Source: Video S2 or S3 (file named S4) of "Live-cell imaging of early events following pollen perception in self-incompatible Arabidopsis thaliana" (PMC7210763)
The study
The authors made Arabidopsis lines carrying Arabidopsis lyrata self-incompatibility genes and filmed compatible and incompatible pollen on cut, living pistils by confocal microscopy.

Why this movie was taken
To follow actin in one stigma surface cell (papilla) in contact with a compatible pollen grain. The stigma (Col-0/AlSRK14) expresses LifeAct:Venus, which labels actin filaments (green). Compatible C24 pollen expresses TURQUOISE (blue). In S2 and S3 the stigma was dual-pollinated at 45% relative humidity and 21 °C. Single panel; each frame is a Z-projection, one stack per minute. The printed clock gives time after pollen deposition, 10 to 24 min. Scale bar 10 µm (printed as mm in the extracted legend).

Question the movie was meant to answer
Does the papilla's actin change while the cell is in contact with this pollen, and if so, where and when?

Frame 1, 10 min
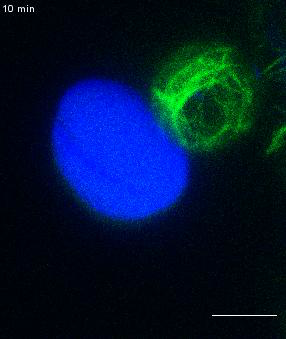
A stigma papilla is in contact with a compatible pollen grain, and the question is whether its actin reorganises where they touch. A dry stigma controls pollen access to water: after a grain adheres, the papilla normally supplies water, the grain rehydrates and germinates, and its tube enters the papilla wall. In Brassicaceae, actin is thought to help direct secretory traffic to the contact site. Self-pollen blocks this when its SCR ligand activates the stigma receptor SRK; C24 pollen should carry no SCR matching AlSRK14, so acceptance should proceed.

At 10 min the TURQUOISE-filled grain is plump but still oval, about 24 by 17 µm, so it is probably partly hydrated, and no tube is visible. The papilla appears roughly end-on: LifeAct:Venus marks a cortical ring of filaments and bundles around a dark centre, probably the large vacuole that presses the cytoplasm to the periphery. Its thickest bundles lie on the pollen-facing side, with a bright patch at one end of the contact. The bias could be an early response, but without a pre-contact view it could equally be existing cables or unevenly distributed cytoplasm. The faint rim on the grain's far side is probably wall or coat autofluorescence, since LifeAct is expressed in the stigma.

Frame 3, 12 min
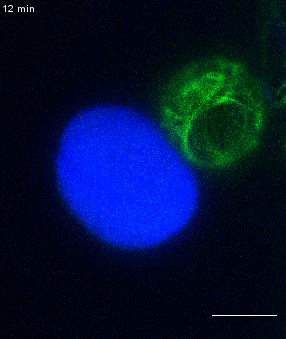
The grain is probably still taking up water: it is a little broader across its short axis in each successive minute while its length barely changes, so it is becoming rounder. The gain is only about 6%, close to what a tilt could produce. No tube has emerged.

The papilla shows no build-up of actin at the contact itself. Its thick pollen-facing cables are gone by 11 min, leaving a short bright streak at one end of the contact. By 12 min finer loops occupy that side, and a bright arc borders the enlarged dark centre; where it faces the grain it lies about 2 µm inside the interface, so it belongs to the cytoplasm around the probable vacuole more than to the contact cortex. Actin bundles can rearrange this fast, but LifeAct:Venus falls by over a third across the whole cell at 11 min and partly recovers by 12 min, as grain and papilla shift together. Bleaching would not recover, so a change in focal depth could explain much of the loss. The 10 min bias therefore looks more like transient or depth-dependent cables than a stable focus of actin recruited by pollen.

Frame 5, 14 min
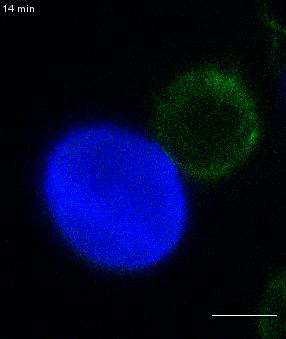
The grain is probably still hydrating: its short axis widens again, to roughly 20 µm, while its length stays near 24 µm. Four successive gains in the same direction since 10 min make water uptake more likely than tilt, though tilt is not excluded. No tube emerges. The TURQUOISE signal dims and becomes uneven, weakest in the papilla-facing half at 13 min and, by 14 min, also along the flank next to it. This could reflect vacuoles or organelles displacing labelled cytoplasm, but much of the grain was saturated until 12 min, so the unevenness may only have become visible.

The papilla still gathers no actin at the contact. At 13 min its brightest LifeAct:Venus patch lies away from the grain, with only faint filaments on the pollen side. By 14 min nearly all resolved filaments are gone, leaving a diffuse cortical ring around a wide, central dark region, dimmest on the pollen side. Because the whole papilla loses about half its signal in that minute, the grain dims too and neighbouring papillae shift in view, the stack has probably moved to a different depth. This loss therefore isn't good evidence of actin depolymerisation.

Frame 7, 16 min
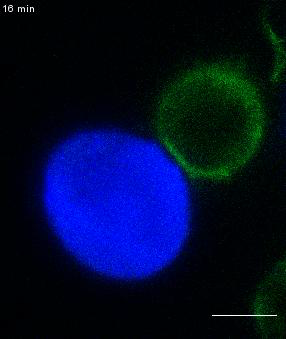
The papilla now has an actin-rich layer along the pollen contact, the first sign here of a localised response. At 14 min this side was the dimmest part of its cortex; by 15 min a thin LifeAct:Venus line borders the grain, and by 16 min it is brighter, follows some 6 to 7 µm of the interface and continues past its lower end. Actin may be assembling or bundling there, which could help direct secretion to the grain. However, the whole papilla brightens by about half and a neighbouring papilla sharpens too, so refocusing contributes. Cytoplasm pressed into a thin sheet between vacuole and wall could also look like this. The contact's roughly threefold gain favours a local change, but it needs to persist.

The grain finishes most of its swelling: its short axis gains nearly 1 µm more by 15 min, to about 21 µm, then stays the same at 16 min. It has no tube, so any actin change precedes visible germination. Its papilla-facing edge, slightly dimmer than the interior at 14 min, is now slightly brighter, while the flank beside it stays weak. Labelled cytoplasm may be moving toward the contact, although a different depth could also reveal this.

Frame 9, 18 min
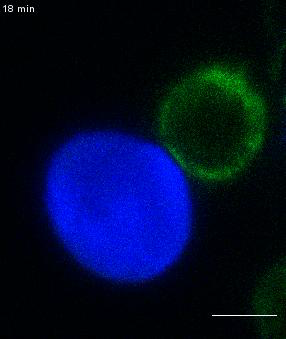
The papilla keeps a thin actin line along the pollen contact but does not build on it. The LifeAct:Venus line loses about a quarter of its brightness by 17 min and then holds at 18 min, when it is no brighter on average than the cortex on either side. It is still about twice as bright as at 14 min. The strongest signal now lies on the side away from the grain, where the cortical layer brightens and thickens. Cortical actin or cytoplasm may be redistributing around the vacuole, as streaming could do within minutes. A neighbouring papilla almost disappears over the same interval, so depth is changing too, but uniform dimming or bleaching would not explain gain on one side and loss on the other. The 16 min peak therefore looks transient or depth-dependent, and the line that remains is not a selective enrichment.

The grain stays at about 24 by 21 µm and has no tube, so its hydration has levelled off. Its TURQUOISE signal keeps rising along the papilla-facing edge, to about 12% above the interior by 18 min. This edge has brightened slightly in each minute since 14 min, so labelled cytoplasm may be gathering there before germination. The gradient is shallow and could also reflect grain thickness, so this is only a guess.

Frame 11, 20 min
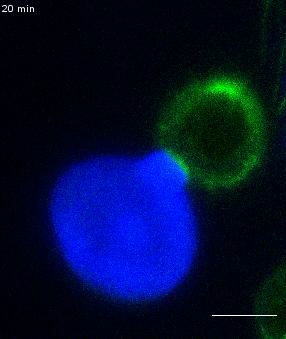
The pollen grain has germinated toward the papilla. By 19 min a blunt TURQUOISE-filled bulge protrudes at the contact, and by 20 min it is a short tube about 5 µm across at its tip, pressed against the papilla. It arises along the papilla-facing edge where labelled cytoplasm had been gathering, toward one end of that brighter edge, which fits that guess but does not pinpoint the exit site. Turgor probably drives the bulge through the grain wall; penetration of the papilla wall is not visible.

The papilla now shows its clearest local actin response: the LifeAct:Venus line at the contact brightens by about half at 19 min into a distinct band. By 20 min the band is brighter still and roughly matches the tube tip's width, at nearly twice the brightness of the cortex on either side. Actin there could guide secretion for wall loosening or reinforce the cortex against the push. Because bulge and band appear within the same minute, their order is unresolved. Cytoplasm squeezed or drawn to the site could contribute. The bright patch on the opposite cortex also gains about half at 19 min, so refocusing or a cell-wide redistribution may contribute to that first step; by 20 min the contact rises further while the patch levels off. Persistence as the tube advances would strengthen the case.

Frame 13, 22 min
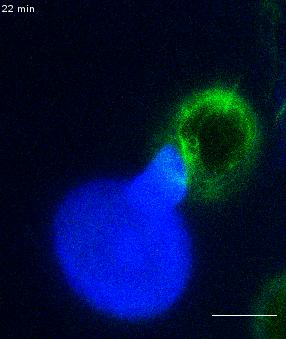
The pollen tube is lengthening against the papilla while the LifeAct:Venus band at the contact persists, which strengthens the case for a local actin response. The tube changes little by 21 min, then by 22 min reaches roughly 6 to 8 µm, tapering and bending along the papilla's flank. The grain body shifts about 3 µm, but the papilla drifts part of the way with it, so the two have separated by only about 1 µm as judged from the papilla's bright far patch. Growth against a held tip may be pushing the grain back slightly, though drift explains most of the movement.

The papilla's band, now seen for four successive minutes, becomes thicker and longer beside the tube. The cortex there looks flattened, and LifeAct overlaps the tube tip, as if the tube is indenting the papilla or entering its wall; projection could produce the same overlap. A loop about 1.5 µm across beside the band may be actin around an organelle or small vacuole. The opposite cortex also brightens and the ring narrows, so a depth change probably inflates the gain.

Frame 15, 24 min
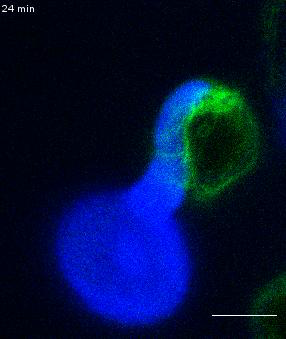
The pollen tube is now growing fast around the papilla and has probably entered its wall. It gains roughly 13 µm in two minutes, about 6 µm in the first and 8 µm in the second, to nearly 20 µm, after the slow start at 19 to 21 min. It bends with the papilla's curve instead of growing straight off; seen end-on, base to tip spans about 150° of the outline. Tube and papilla now share one rounded outline, with the papilla's cytoplasm flattened inward along the tube. In Arabidopsis, pollen tubes grow between the two layers of the papilla wall and dent the cell inward as they pass (PMC7462616). The inward flattening here fits that, though the wall itself is unlabelled. Changing depth may add to the apparent speed by bringing more of the tube into view.

The papilla's actin response now extends with the tube. The short contact band becomes a thinner but continuous LifeAct:Venus line along the tube's inner flank. Fine strands cross the tube, three at 23 min and one at 24 min, probably papilla actin above or below it. The brightest patch meets the tip, but it was already in place before the tube arrived, so the tube may have reached it rather than recruited it. The opposite cortex thins and dims, so redistribution of actin or cytoplasm, as well as changing depth, may contribute.

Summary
A dry stigma papilla controls a pollen grain's access to water. Once the grain is accepted, it hydrates, germinates and sends its tube into the papilla wall, and papilla actin is thought to support the secretion this needs. From 10 to about 15 min the TURQUOISE-labelled grain rounded, its short axis widening from about 17 to 21 µm, probably through water uptake, which then levelled off. Its length-to-width ratio fell from about 1.4 to 1.2; grains in this system must pass below 1.4 before germinating (PMC7210762). The papilla's LifeAct:Venus cables gave way to a diffuse cortical ring around the probable vacuole, partly through changing depth. A contact line appeared at 15–16 min and weakened at 17–18 min without disappearing. At 19 min the grain germinated toward the papilla, and a distinct LifeAct band formed at the bulge in the same minute. The tube lengthened slowly until about 21 min, then faster, reaching nearly 20 µm by 24 min. It curved around the papilla and flattened the cell's cytoplasm inward, which suggests growth within the wall, while actin lined its inner flank.

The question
Partly answered. Papilla actin does change, and the most convincing change is at the contact from 19 min, when the tube emerges. The band is nearly twice as bright as the neighbouring cortex at 20–21 min, roughly matches the tube tip's width, persists through 22 min and extends along the tube by 24 min. During hydration no stable focus formed: the 10 min cables were lost, the pollen side was dim at 14 min, and by 18 min the contact line was no brighter than the cortex beside it. Because bulge and band appear together, the movie cannot show whether actin anticipates germination or responds to it. In another compatible pollination from the same study, bulge and band also become distinct in the same minute. Whether the tube's pressure or a compatibility signal triggers the focus is still open (PMC7210762). Changing depth, displaced cytoplasm, a far-side patch that gained as much at 19 min, one cell and no pre-contact view or incompatible grain also limit the answer.

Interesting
The tube curls around the papilla, spanning about 150° of its outline. If the papilla is seen end-on, the tube is growing around its circumference instead of toward its base. On wild-type stigmas around flower opening about 60% of tubes grow straight and 30% make a half-turn, and coiling increases as papillae age and their walls soften (PMC7462616), so wall mechanics may guide this one. I am confident of the curve, less so of its direction; a 3D stack with a labelled wall would test it.

TURQUOISE signal along the papilla-facing edge rose slightly each minute from 14 to 18 min, before the tube emerged there. The grain may polarise toward the contact before germinating. Confidence is low, because the rise is small, the tube emerged toward one end of the brighter edge and depth was changing; a pollen actin or vesicle marker, imaged in many grains, could show whether the gathering predicts the exit site.

The papilla had a bright LifeAct patch on its far side, recognisable from 13 min and strongest from 19 min, and the tube tip meets it at 24 min. This could be a pre-existing actin-rich region or simply thicker cytoplasm, perhaps around the nucleus. Confidence that it guides the tube is low; imaging LifeAct with cytosolic and nuclear markers, then locally disrupting papilla actin, would help.

